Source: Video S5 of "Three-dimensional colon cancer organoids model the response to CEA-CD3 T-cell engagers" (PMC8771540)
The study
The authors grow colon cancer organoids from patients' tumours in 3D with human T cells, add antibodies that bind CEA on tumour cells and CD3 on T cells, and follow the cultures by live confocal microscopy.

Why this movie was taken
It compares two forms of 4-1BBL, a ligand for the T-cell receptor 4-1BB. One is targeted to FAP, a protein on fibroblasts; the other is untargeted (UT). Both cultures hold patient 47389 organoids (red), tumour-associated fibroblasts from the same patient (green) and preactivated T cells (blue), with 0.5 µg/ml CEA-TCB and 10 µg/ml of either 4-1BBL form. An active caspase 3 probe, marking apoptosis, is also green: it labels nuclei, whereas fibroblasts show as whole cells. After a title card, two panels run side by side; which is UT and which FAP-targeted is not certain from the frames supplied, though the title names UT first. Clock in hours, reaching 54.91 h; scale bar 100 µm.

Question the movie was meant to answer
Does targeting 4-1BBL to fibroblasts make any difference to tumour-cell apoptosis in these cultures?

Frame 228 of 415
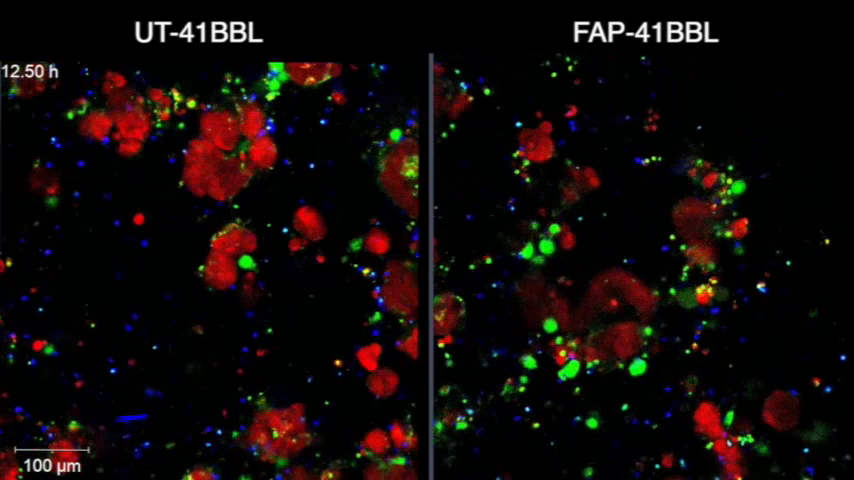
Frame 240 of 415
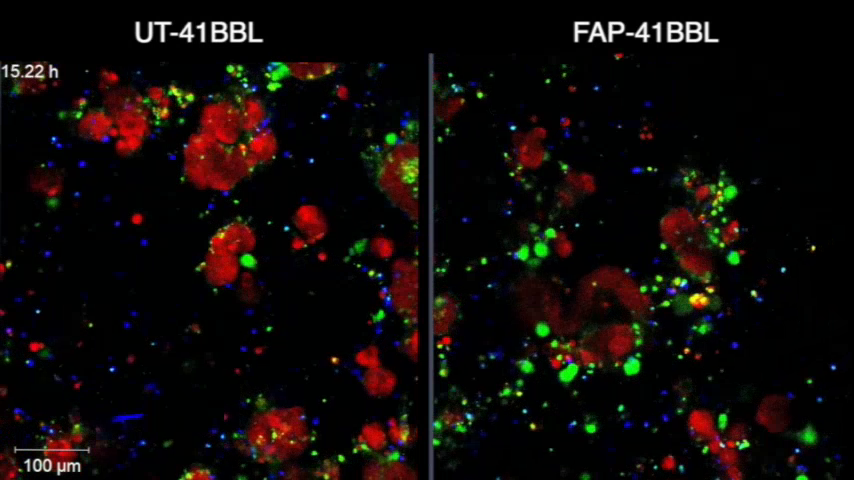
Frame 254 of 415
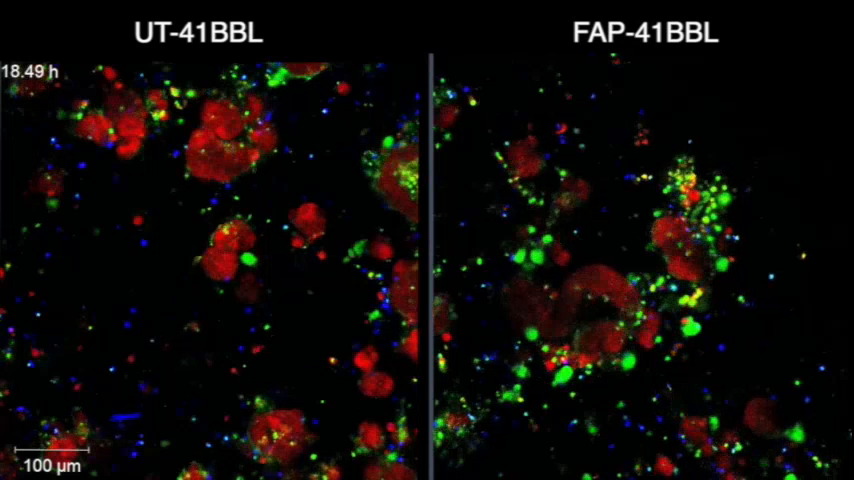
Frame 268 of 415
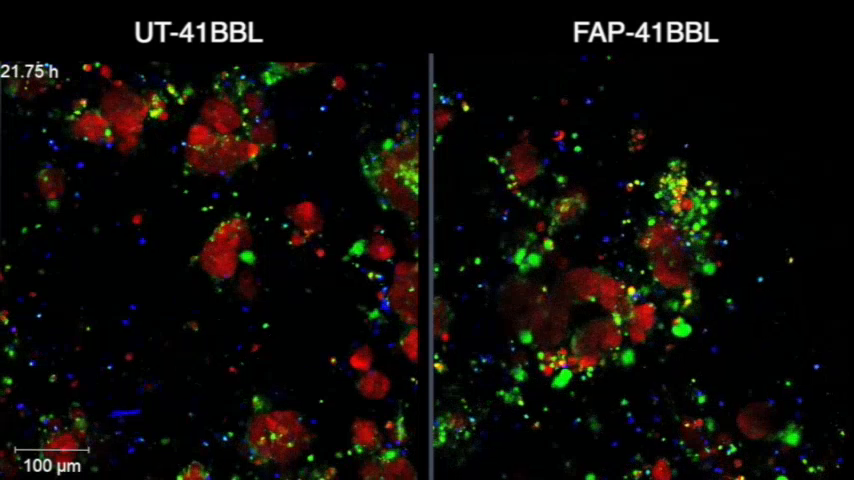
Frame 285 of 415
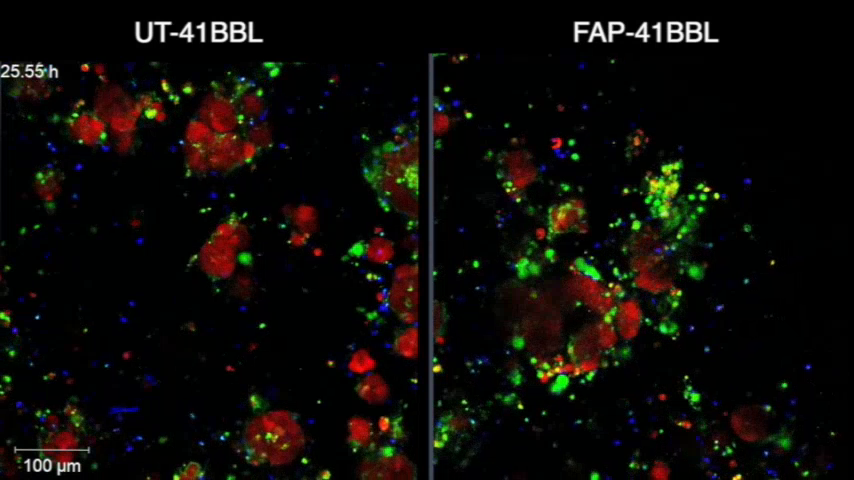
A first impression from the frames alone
A dense focus of similar-sized round caspase-range bodies builds beside the tumour, with few labelled T cells in it. From about 12 h, separate round bodies accumulate mainly outside the tumour outline; many show no tumour or T-cell label. Only the uppermost ones later overlap tumour signal. Their shape and spacing differ from the irregular fragments seen where small tumour bodies break up. They could be T cells that arrived, killed and died (losing their dye), extruded tumour cells that lost label, or a disintegrating fibroblast group. If they are T cells, the strongest 'killing' focus is partly a T-cell graveyard, which would fit the falling T-cell count.

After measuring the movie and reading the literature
Dying-cell cluster is mixed, not proven T cells
In one place in one movie, a cluster of round dying bodies builds up beside a small tumour clump that is breaking up; at its peak about two thirds carry some tumour dye, but the origin of the rest cannot be told from these pictures.

What cannot be settled comes first. The images hold no lasting lineage marker, so the origin of the bodies without tumour dye is unknown. Two substitute tests were run. Looking for T-cell dye at the site of each new body failed its own positive control in movie 1. Following red body by body gave a weak answer: 14 of 16 red bodies lost red, but only 3 became label-poor, and over all 38 tracks the fall was not significant (22 fell, p = 0.10).

What is seen is one focus, in one panel. Round green bodies rise from 3 at frame 199 to 34 at frame 273 and then decline. Up to 34 lie within 60 µm, against a steady 12-14 at the densest place in the untargeted panel once the scale bar is left out. This is one field per treatment and says nothing about the treatment effect. Few labelled T cells are close, 0-4. The focus is on a small organoid and its nodules, not on the large multilobed one.

The first reader understated the tumour label. Red excess is present in 6 of 13 bodies at frame 225 and 21 of 32 at 254, falling to 3 of 14 at 307. Bodies away from tumour show less over frames 225-273. Two red nodules vanish beside the focus, and red in the upper cluster nearly halves at constant green. I therefore favour a mixed focus with tumour breakdown as the largest source, at about 0.5. Turnover, focus change and regression to the mean remain possible.

Against this, 16 of 38 tracked bodies began without clear red and none gained it. They may be T cells, fibroblast pieces or tumour cells that lost dye earlier. A small excess of blue at new sites several time points earlier (7-10% against 0-2%) leaves room for some T cells. The T-cell fall itself does not point to the focus, since it was steeper in the untargeted panel. A neighbouring fibroblast shrinks, mostly after the main rise.

Similar clusters appear in 1 of 4 other movies (movie 3), but there tumour and T cells share a colour. The paper pictures such clusters (Figs 3E, 6D, S6) and excludes caspase-positive T cells and green outside tumour cells from its counts. The nearest outside work, PMC11087266, separates lineages by staining.

Verdict: a real but single and mixed focus. The graveyard reading is neither shown nor excluded.

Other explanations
(1) T-cell graveyard as the main source, about 0.2. For: T-cell-like size; 16 of 38 tracked bodies lack red at start; caspase-positive T cells occur in these cultures (authors exclude them). Against: blue-dominant signal preceded 3 of 72 new bodies at one time point earlier, against 3% of 216 random sites, though 7-10% at lags 5-8 v 0-2% (this small early excess favours some T cells); T-cell counts fell 49 to 40 in FAP and 93 to 54 in UT over frames 218-273, so the fall does not track the focus. The test is not valid as an exclusion: its positive control failed (movie 1 births 23-26% blue-dominant v 20% random).

(2) Fibroblast breakdown as the main source, about 0.1. For: an adjacent green fibroblast shrinks (132 px at frame 225, 76 at 254, undetected at 259) and another appears to divide near frame 302; red-free bodies fit. Against: much of the rise (13 to 28, frames 237-251) came while it was still about 100 px; movie 3, whose title lists no fibroblasts, has similar clusters, though their origin is unknown.

(3) No single main source, or bodies entering the focal plane, about 0.2. The panel drifts about 84 px sideways between frames 199 and 326.

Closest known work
Nearest: PMC8771540 (source; opened, passages and figures): same cultures, similar clusters pictured, exclusion rule for caspase-positive T cells; the focus is not followed over time.
PMC11087266 (opened, passages): TCB-treated intestinal organoids and tumouroids; caspase-3 with cytokeratin and CD4/CD8 stains in zones around organoids. Same: TCB-induced death at organoids. Differs: fixed sections with lineage markers.
PMC9849137 (opened, one passage): live T-cell and organoid tracking with a dead-cell dye.
PMC6463631 (opened, passages): cibisatamab on organoids by GFP growth; no single-cell death imaging in the passages read.
Left as new: only the time course and label make-up of one focus, which is descriptive.

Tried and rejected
Size as a lineage marker: overlaps. Raw colour ratios: smeared by compression; simulated null did not match the movie. Birth-colour test: failed its control. Body-by-body red loss: direction as expected in 14 of 16 red bodies, but only 3 of 16 became label-poor and p = 0.10 over 38 tracks. My earlier statement that label-free bodies are most simply faded tumour cells: withdrawn. Apparent UT cluster at lower left: mostly scale-bar detections, with a few real bodies.

